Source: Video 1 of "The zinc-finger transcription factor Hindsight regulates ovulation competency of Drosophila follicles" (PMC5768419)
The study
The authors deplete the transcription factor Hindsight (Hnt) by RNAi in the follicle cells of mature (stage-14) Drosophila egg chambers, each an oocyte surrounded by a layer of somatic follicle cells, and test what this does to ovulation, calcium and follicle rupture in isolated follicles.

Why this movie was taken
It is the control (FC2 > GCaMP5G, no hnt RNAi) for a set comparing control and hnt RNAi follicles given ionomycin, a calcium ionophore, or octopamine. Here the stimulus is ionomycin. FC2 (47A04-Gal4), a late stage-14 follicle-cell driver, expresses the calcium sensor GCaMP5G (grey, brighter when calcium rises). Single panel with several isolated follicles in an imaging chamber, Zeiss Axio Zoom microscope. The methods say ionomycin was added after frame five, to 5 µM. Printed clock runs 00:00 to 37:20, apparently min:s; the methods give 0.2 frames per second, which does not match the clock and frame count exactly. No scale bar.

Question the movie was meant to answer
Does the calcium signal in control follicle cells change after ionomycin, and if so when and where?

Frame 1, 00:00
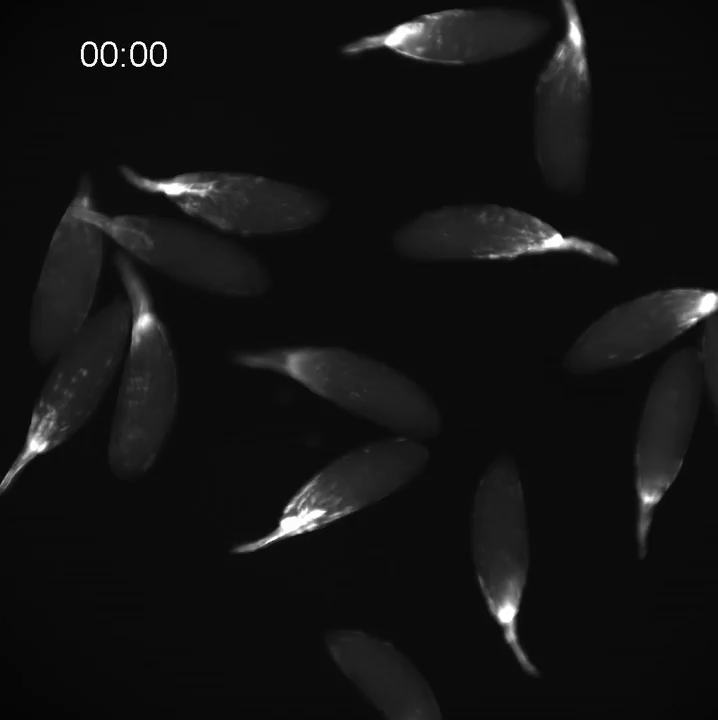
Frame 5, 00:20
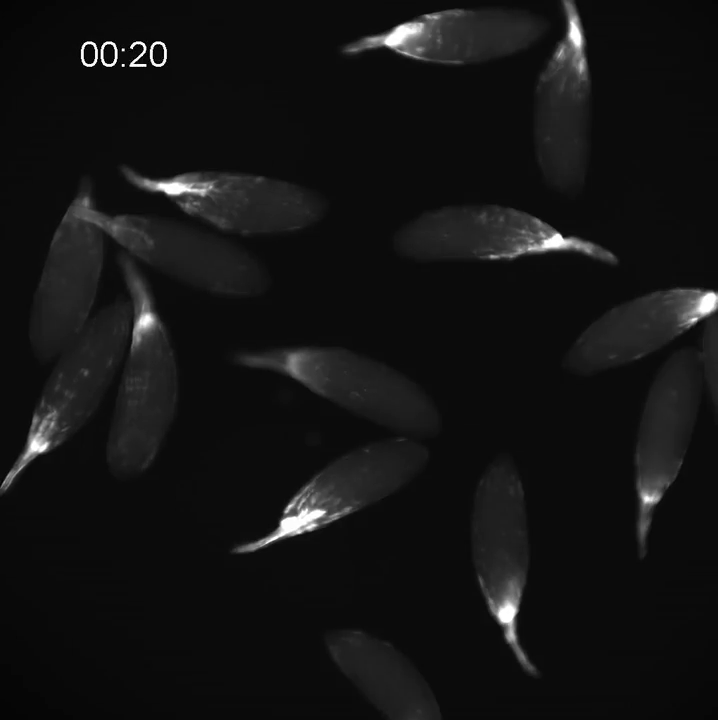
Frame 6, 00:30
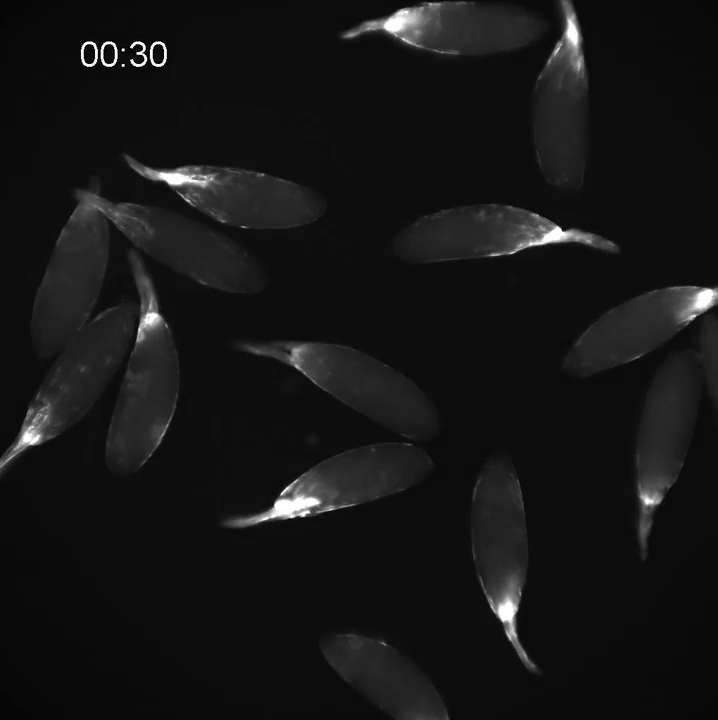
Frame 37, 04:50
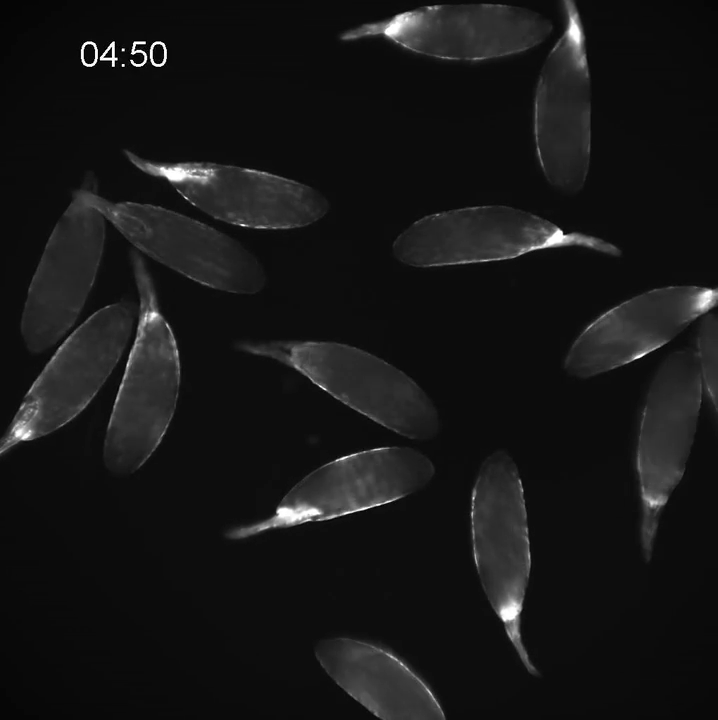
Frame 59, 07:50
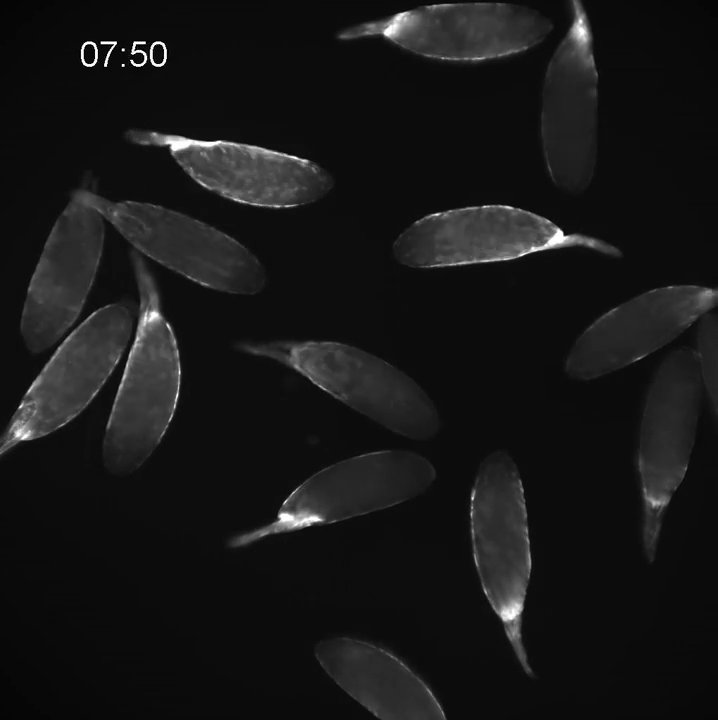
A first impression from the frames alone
Early pulses travel from posterior to anterior, starting near the end where follicles open. Seen: in several layers the pulse starts posteriorly and reaches the anterior tens of seconds later, although the posterior tip itself stays weak. Inference: with a bath-applied ionophore no fixed polarity is expected, so the posterior cells may have lower threshold, more entry or better access, and the signal may be relayed. Speed of about 4 to 7 µm/s assumes a half-millimetre follicle.

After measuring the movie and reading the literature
First calcium pulse tends to start rearward
In one dish of control fly egg follicles given a calcium-raising drug, the first calcium pulse reached the front 10 to 40 seconds after the rear in 4 or 5 of 7 measurable follicles and clearly ran the other way in none, while the second pulse did so in only 4 of 9 and was nearly simultaneous in most others.

Mature fly follicles open at their posterior end when their follicle cells receive a calcium signal. The first reader saw the first two calcium pulses after ionomycin run from posterior to anterior. The evidence supports a tendency for the first pulse, not a rule for both, and the direction is unreplicated: there is no second control ionomycin movie.

For the first pulse, 5 of 7 follicles of known polarity and measurable at both ends had an anterior lag above one frame, 2 were near-simultaneous and none was reversed (p=0.017). The weakness is a bright, fading anterior glow. Removing its linear trend leaves 4 of 7 (p=0.061), and cross-correlation gives a clear lag in 6 of 13 with 2 reversed. Four follicles survive detrending, and in one the front is plain by eye, moving from rear to front over frames 9-18. Imposed delays were recovered in two strong follicles but not in the reader's tilted one, whose first-pulse timing I therefore discard; reversals are somewhat underestimated. A follicle-axis model fits better than a dish-direction model.

For the second pulse only 4 of 9 were posterior-first and the other 5 nearly simultaneous (detrended); another measure even finds 4 of 13 reversed. The tilted follicle does carry a convincing slow wave here, about 4 um/s if half a millimetre long, while its immediate neighbour rises everywhere at once.

A fixed posterior advantage should act each time, so I lean towards transients shaped by recent cell state: anterior cells are often bright before the drug, and a brighter anterior goes with a longer second-pulse lag (rho 0.71, exploratory). The same ratio fails to predict the first-pulse lag, and the idea that a swept layer fires synchronously next time is not significant (p=0.18 and 0.21). Cause is untested: relay, entry and threshold need gap-junction block or local drug application.

Early pulses reach threshold in 10 of 14 control follicles, in 0 of 19 hnt RNAi ionomycin follicles and in 0 of 10 octopamine controls. In the hnt RNAi octopamine movies it is 0 of 9 and 3 of 9, the largest being a drifting follicle.

The paper plots the two humps in Figure 6-figure supplement 1D but measured one central region; Figure 6 holds no calcium timing. Follicle-cell waves through Inx2 are known, with random starting cells, and posterior-first waves are known in the egg. This is a modest new case of a known kind, overstated by the first reader.

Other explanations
1. Fixed posterior property (threshold, entry, earlier Hnt), ~25%. For: no clear reversal in pulse 1 (0 of 7); the paper says Hnt rises first in posterior cells. Against: 5 of 9 synchronous in pulse 2; sustained rise biased only weakly in video 1 (median +0.9 frame, 7 of 14 above 1, p=0.014) and not in videos 2-4 (medians +0.1, +0.4, 0.0).
2. Measurement artefact from decaying anterior glow, haze or weak signal, ~20% for the population bias: detrending cuts pulse 1 to 4 of 7. It does not explain F9 pulse 1 or F12 pulse 2, whose fronts are visible. Refocus at frame 5-6 (sharpness jump) precedes the pulses.
3. Drug access, flow or anterior shielding, ~10-15%. Dish direction alone fits pulse 1 worse, but dish position does correlate with onset: R2 0.24 and 0.29 (pulses 1, 2), 0.52 (late rise), 0.75-0.87 (videos 2-4). Shielding by the appendage sheath is not excluded.
4. Oocyte activation wave, <5%: sensor is in follicle cells, signal is in rim and patches and recurs; the egg wave does not oscillate.
Relay versus a gradient of delays cannot be separated here.

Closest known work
Nearest: PMC5256874 (opened, passages). GCaMP6 waves spread between Drosophila follicle cells, need Inx2, blocked by octanol and carbenoxolone. Same: wave in follicle epithelium. Differs: border-cell-stage study, random 1-2 starting cells, no ionomycin. Left as new: a posterior-first tendency in pulse 1 in mature follicles under ionomycin.
PMC4400597 (opened, passages): egg-activation wave starts posteriorly in 69%, anteriorly in 18%; but in the oocyte, single, hypotonic trigger.
PMC4980486 (opened, passages): slow InsP3R waves in wing discs, 0.76 um/s in vivo; other tissue and trigger.
PMC4608792 (opened, passages): follicle-cell calcium rise ~6 min after octopamine; ionomycin ruptures follicles; no wave or oscillation in passages found.
PMC5317010, PMC6065002, PMC7239656: not opened, search openings only.

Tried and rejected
Same direction in both pulses: rejected; pulse 2 is 4 of 9, p=0.60 in a check. Dish-wide flow as sole cause of pulse 1: worse than the axis model. Anterior brightness as cause of the pulse-1 lag: rho -0.04. Pulse-1 anterior amplitude predicting pulse-2 timing: rho -0.30, p=0.37. History effect: p=0.18 and 0.21. Polarity of the sustained rise in videos 2-4: none. F12 as pulse-1 evidence: dropped, failed the positive control. F14: dropped from counts, polarity unknown. Pixelwise maps: noisy in weak follicles.

